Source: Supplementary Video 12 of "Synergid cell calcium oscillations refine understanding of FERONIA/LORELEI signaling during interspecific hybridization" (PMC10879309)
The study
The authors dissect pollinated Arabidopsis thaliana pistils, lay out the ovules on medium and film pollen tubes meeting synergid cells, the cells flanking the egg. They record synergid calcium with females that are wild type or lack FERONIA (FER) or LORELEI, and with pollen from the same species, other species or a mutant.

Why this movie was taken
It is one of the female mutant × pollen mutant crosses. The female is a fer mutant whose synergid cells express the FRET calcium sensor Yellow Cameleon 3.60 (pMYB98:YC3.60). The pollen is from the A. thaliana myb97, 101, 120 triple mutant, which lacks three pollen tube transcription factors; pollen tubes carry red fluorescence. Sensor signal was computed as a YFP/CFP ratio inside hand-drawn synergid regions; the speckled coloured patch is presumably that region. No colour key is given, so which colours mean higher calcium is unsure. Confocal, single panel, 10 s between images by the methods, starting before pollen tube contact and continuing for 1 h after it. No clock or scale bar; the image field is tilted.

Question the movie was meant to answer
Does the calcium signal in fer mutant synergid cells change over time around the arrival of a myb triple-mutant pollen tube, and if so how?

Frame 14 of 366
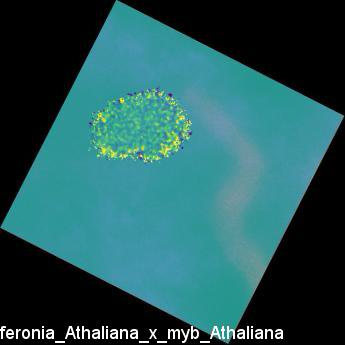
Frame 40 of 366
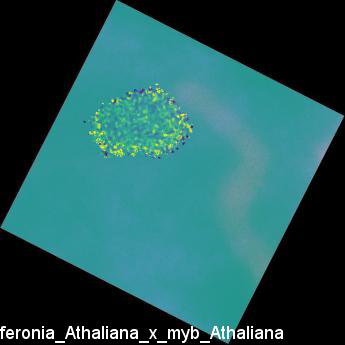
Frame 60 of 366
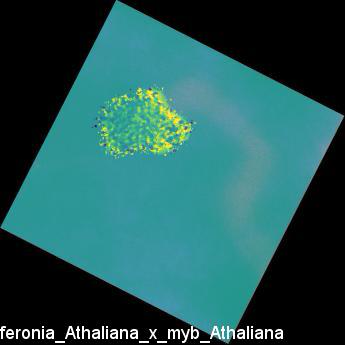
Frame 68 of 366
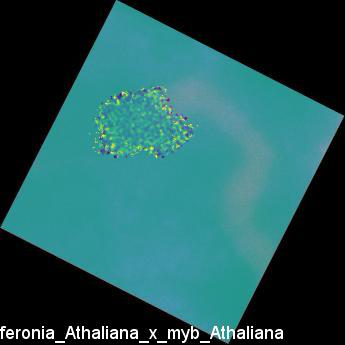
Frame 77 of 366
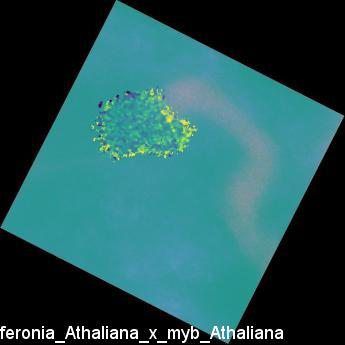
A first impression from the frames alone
The first ratio rise fills about half of the synergid region and stops partway, possibly because only one synergid responded. Seen: at frame 60 the high YC3.60 ratio fills the indented flank and the tube-side half, while the far half stays near its earlier level. By frames 63-68 it has fallen back without visibly crossing. Notes on later rises (around frames 104 and 168-180) describe the whole interior. Inference: the border may be the wall between the two synergids, so the touched cell fires first and both are recruited later. The alternative is a graded calcium signal within one cell that decays with distance from contact. Established: fer synergids were reported to lose the normal calcium response, so a contact-side response without FERONIA would be notable. Limits: the two cells cannot be resolved here, and channel misalignment during sudden indentation could produce a one-sided high edge.

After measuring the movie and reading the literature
Calcium flash stronger beside the arriving pollen tube
In one plant ovule lacking the FERONIA receptor, a brief calcium-sensor flash in the pair of cells that receive the pollen tube is stronger on the tube side, but the far side rises too and the paper's own traces show both cell regions rising together, so it does not show that only one cell responded.

What could not be tested comes first. Raw YFP and CFP are not recoverable from this composite, the wall between the synergids is not visible, and no second fer ovule gave clear transients. All claims are about one ovule.

When a pollen tube reaches the two synergids beside the egg, they normally pulse with calcium, and this needs FERONIA. The first reader saw a flash filling only the tube-side half in a fer ovule and suggested that one synergid fired alone.

The flash is real: it peaks at frame 60, about 12 times frame noise, lasts two to three frames and is stronger towards the indented flank. But the far half also rises, by nearly half as much (0.056±0.008 against 0.123±0.014), as it does in 5 of 6 transients. A sharp border is neither shown nor excluded: a step fits frame 60 marginally best, and over six transients decay wins clearly in three and a step narrowly in three. There is no half-then-whole sequence: frame 79 is more one-sided than 60, 104 is equal within error, and only 168-169 is near even.

The source paper weighs most. Six peaks of its Fig. 4A 'feronia' panel match this movie in time. At this event the left and right synergid traces both rise, about equally, and more equally than at the next large peaks. That is the reverse of one cell first and both later. The regions were hand-drawn and I read heights by eye. An oblique split roughly along the tube axis reproduces those ratios and a near/far split does not, so the near-far axis probably does not cross the wall; this match is post hoc.

Results against a simple contact gradient: only 2 of 6 transients point at the indented flank, the other four at the lower right. The right half is stronger in 12 of 13 transients in wild type x wild type and 14 of 14 in wild type x myb, but 7 of 12 printed events in the latter are mainly lateral, so strongly one-sided flashes do occur, and a one-cell response is possible in general.

Misregistration is less likely, since the far edge rises and the patch moves only 1-2 pixels.

The authors already report occasional weak transients in 4 of 10 such crosses. What is left is an uneven spatial pattern in one fer ovule, cause untested. Supplementary Fig. 4C, which holds the replicates, was not available.

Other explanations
1. Only the contacted synergid fires, border = wall (the reader's idea): about 12%. For: step marginally best at frame 60; 168-169 more even; strongly one-sided lateral transients exist in WT x myb (mask approximate). Against: far rise of 4-6 SD; both published traces rise equally at this event, more equally than later; 79 is more one-sided than 60. Survives if the far rise is out-of-focus light and the published regions do not follow the cells. 
2. Channel misregistration or motion: about 10%. For: edge-weighted, coincides with shape change; raw channels not available. Against: far edge rises, not falls; centroid shifts at 59-61 are 1-2 px in x, only slightly above neighbouring frames; similar rises at 104 and 168. 
3. Red tube light or its imperfect subtraction (a Methods step): about 5%. Against: far side also rises and the event lasts 2-3 frames; not measured directly. 
4. Synergids superimposed in depth (7 of 10 wild-type x wild-type ovules): remaining few percent as a reason why no region maps to a cell; compatible with the best explanation but would remove its two-cell part.

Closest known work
PMC10879309 (opened, source) is nearest: same recording, both synergid regions traced, residual transients reported in 4 of 10 fer x myb crosses. Left as new: only the spatial unevenness of these transients in one fer ovule. 
PMC4160995 (opened, passages): review; synergid oscillations start on tube contact and depend on FER and LRE; no spatial gradient in the passages seen. 
PMC11593715 (opened, passages): receptive and persistent synergids show distinct oscillation patterns; no fer imaging in the passages seen. 
Iwano 2012, Denninger 2014, Ngo 2014: not found in the searchable set, not opened; that wild-type rises begin at the micropylar end is my recollection, a lead only. 
PMC4412406, PMC3836714: listed by search, not opened.

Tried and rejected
First segmentation cut off the patch top, replaced. Step, plane and exponential models on 6x6-pixel block means: mixed, 3 of 6 for decay and 3 of 6 for a step, narrowly. Misregistration by far-edge sign and centroid shift. Splits at 13 angles against eye-read published ratios. Transient detection in WT x myb, lre x myb and WT x WT with approximate masks (lre not relied on) and in fer x WT (nothing convincing, low sensitivity). Seven literature searches gave no paper on one-synergid responses in fer. I dropped the earlier wording that tube-side decay is the ordinary form in wild type, because WT x myb is largely lateral.

